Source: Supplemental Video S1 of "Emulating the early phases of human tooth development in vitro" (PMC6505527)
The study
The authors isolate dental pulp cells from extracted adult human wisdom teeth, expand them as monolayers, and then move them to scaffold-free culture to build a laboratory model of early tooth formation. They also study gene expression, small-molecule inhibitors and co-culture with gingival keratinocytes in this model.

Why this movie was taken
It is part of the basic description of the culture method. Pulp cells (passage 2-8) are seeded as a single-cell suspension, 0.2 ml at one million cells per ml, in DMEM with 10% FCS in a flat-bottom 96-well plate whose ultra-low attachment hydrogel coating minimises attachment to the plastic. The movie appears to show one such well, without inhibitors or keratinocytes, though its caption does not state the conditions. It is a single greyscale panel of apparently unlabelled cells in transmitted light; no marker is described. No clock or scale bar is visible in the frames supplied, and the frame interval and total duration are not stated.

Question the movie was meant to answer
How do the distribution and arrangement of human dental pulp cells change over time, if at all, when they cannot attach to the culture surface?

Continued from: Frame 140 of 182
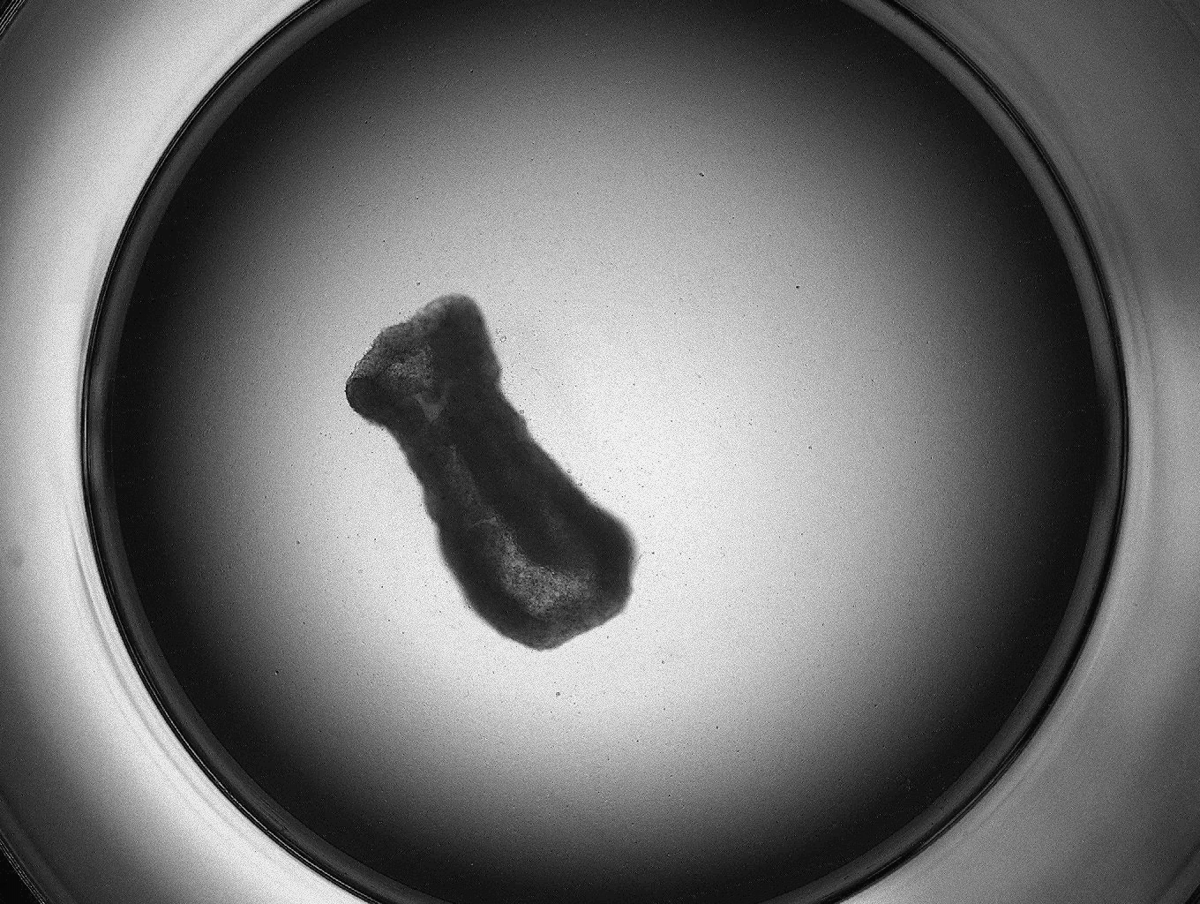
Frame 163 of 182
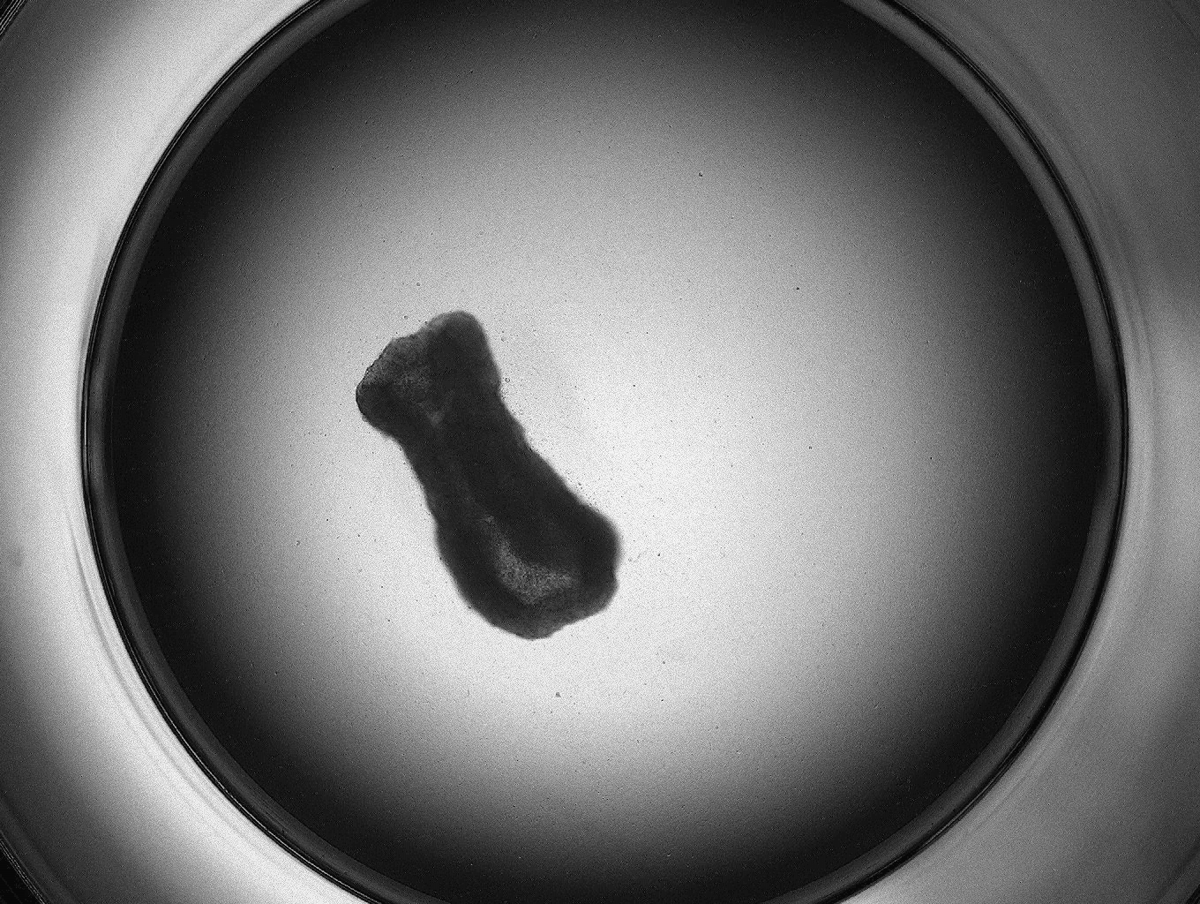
The pulp-cell band keeps compacting as a free, cohesive tissue, with no new fold or sudden release. It loses about 7% of its length and 5% of its overall width, clearly less shortening than over the previous, equally long interval. The ends still draw toward each other, as expected if internal actomyosin tension is balanced but increasingly resisted by packed cells and matrix.

The thin areas keep thickening or filling. The upper thin area darkens and the pale strip between the flaps fades into its surroundings, while the lower thin area shrinks but remains the clearest. The persistent grey patch near the upper end now narrows and dims, so cells there are probably closing or covering it, though this view cannot separate the two.

The waist and broad ends remain, and a small notch forms in the lower end's margin, perhaps by local buckling, so edge smoothing is not uniform. Little debris gathers nearby, which favours denser packing and thickening over major cell loss.

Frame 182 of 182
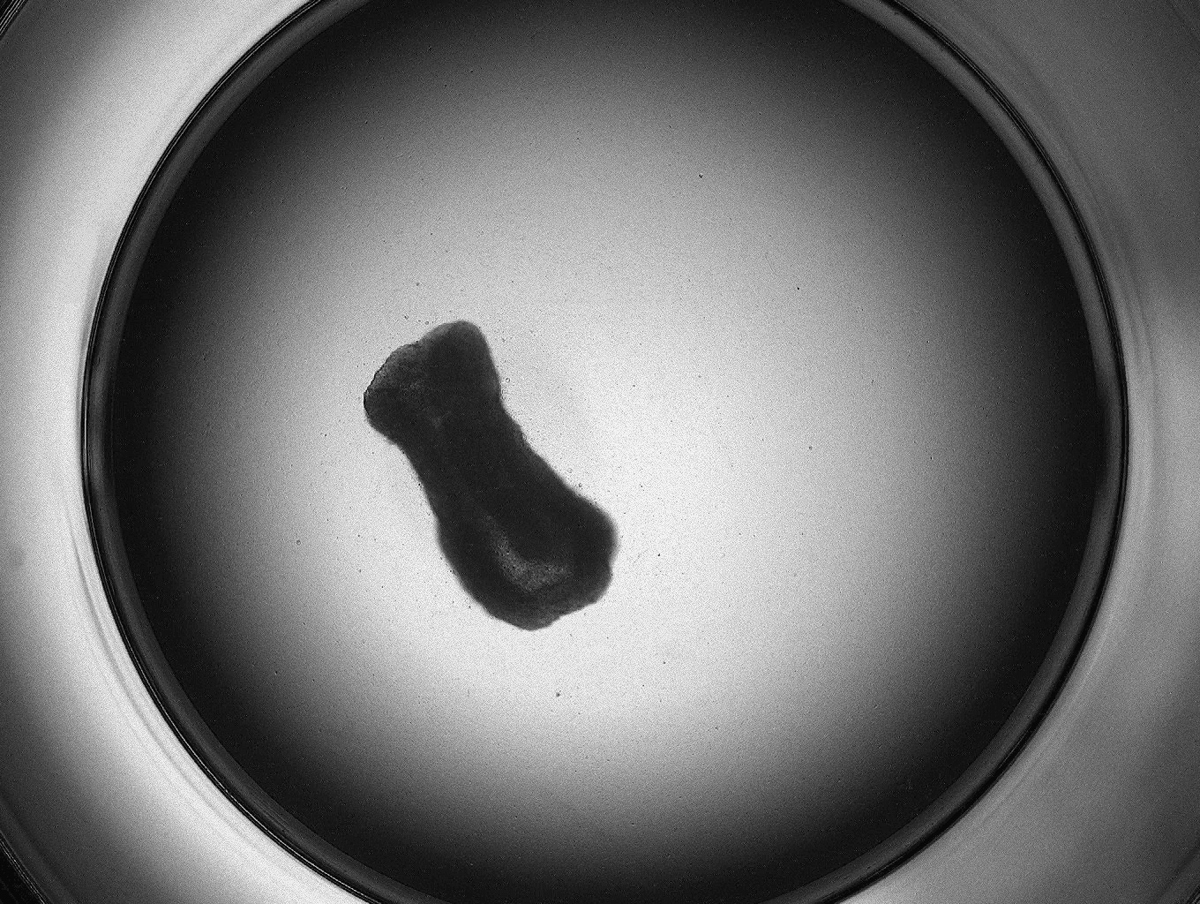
The pulp-cell band is still compacting as one cohesive tissue, but more slowly. It loses about 6% of its length and 3% of its width, and its area falls at roughly three-quarters of the previous rate, with both ends creeping inward past stationary specks. Actomyosin tension is probably nearing balance with the resistance of packed cells and matrix, though no plateau is reached.

The lower thin area contracts and dims, the upper end darkens, and the last grey patch shrinks to a faint spot, so the cells keep thickening, closing or covering the thin places. The waist and the notch persist, which suggests that the folded layers set a shape that slow compaction has not erased.

Denied attachment, the pulp cells have thus gone from an even carpet to a single dense body, by local clumping, whole-sheet contraction and folding. This resembles mesenchymal condensation in form, but without markers the movie cannot show tooth-forming identity, layer fusion or internal viability.

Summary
Pulp cells denied a substrate bind one another and, probably through actomyosin tension carried by cadherin and integrin–matrix links, gather into one tissue. No clock is given, so times are frame numbers. Rounded cells first carpet the well floor evenly (frames 1–2). By frame 25 they clump locally and open a porous, connected sheet, while the outermost cells already creep off the wall and the centre stays still. From about frame 31 bare floor opens beside the wall, and by frame 52 the whole visible edge is retreating. Whole-sheet contraction then closes many gaps and builds a thick rim by frame 70. One margin folds over from about frame 71–72. The opposite margin starts to curl at about frames 81–83 and swings in within one frame step at frame 84, probably as residual adhesion gives way or the curled edge snaps over. By frame 94 the flaps meet, leaving a layered band over roughly a tenth of the floor. The band then compacts ever more slowly to about a twentieth by frame 182, shortening more than it narrows, darkening and smoothing but keeping its waist. The molecular drivers are inferred, not seen.

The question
The cells' distribution and arrangement change profoundly: an even carpet (frame 1) becomes a porous network (29), a detached contracting sheet (52–70), a folding sheet that ends as a layered band (72–94) and one dense, waisted body (182). Almost no cells are left outside it. The movie answers the descriptive question clearly for this well. It answers only partly how the change happens, because contraction, crawling and piling up cannot be separated without labels, and loss of some cells cannot be excluded. It cannot give rates in hours, show that layers fuse, or establish tooth-forming identity. One well without an adhesive control also cannot prove that lack of attachment is the cause.

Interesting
1. The sheet becomes three-dimensional largely by folding (frames 72–94), and the second flap is abrupt although part of its rim had begun to curl just before. Stored tension may be released when weak adhesion fails, or a curled edge may snap over on its own. The same side had already let go in jumps at frames 59 and 71, which favours adhesion. I am confident of the folding, only moderately of the release. Test: side-view or light-sheet imaging, blebbistatin, laser cuts at the rim, and replicate wells to see whether folding recurs.

2. The waist stays at about 70% of the broad end's width from frame 94 to 182, although length falls by about a third and margins smooth. Layers and matrix may make the tissue solid-like, so early folds set its final form; slow relaxation that would finish later is also possible. Moderately sure. Test: longer imaging, nuclear tracking, aggregate-fusion or micropipette assays, and blocking fibronectin or collagen assembly.

3. Gaps widen while the sheet leaves the wall, then close first on the side whose edge is free (from about frame 50), while those on the side still held stay wide until it lets go (frame 59). Holes may be kept open where the edge is anchored and relax where it is not. Fairly sure of the sequence, unsure of the cause. Test: live actin and cadherin reporters, cadherin- or integrin-blocking antibodies, cutting the held edge free, and varied seeding density.

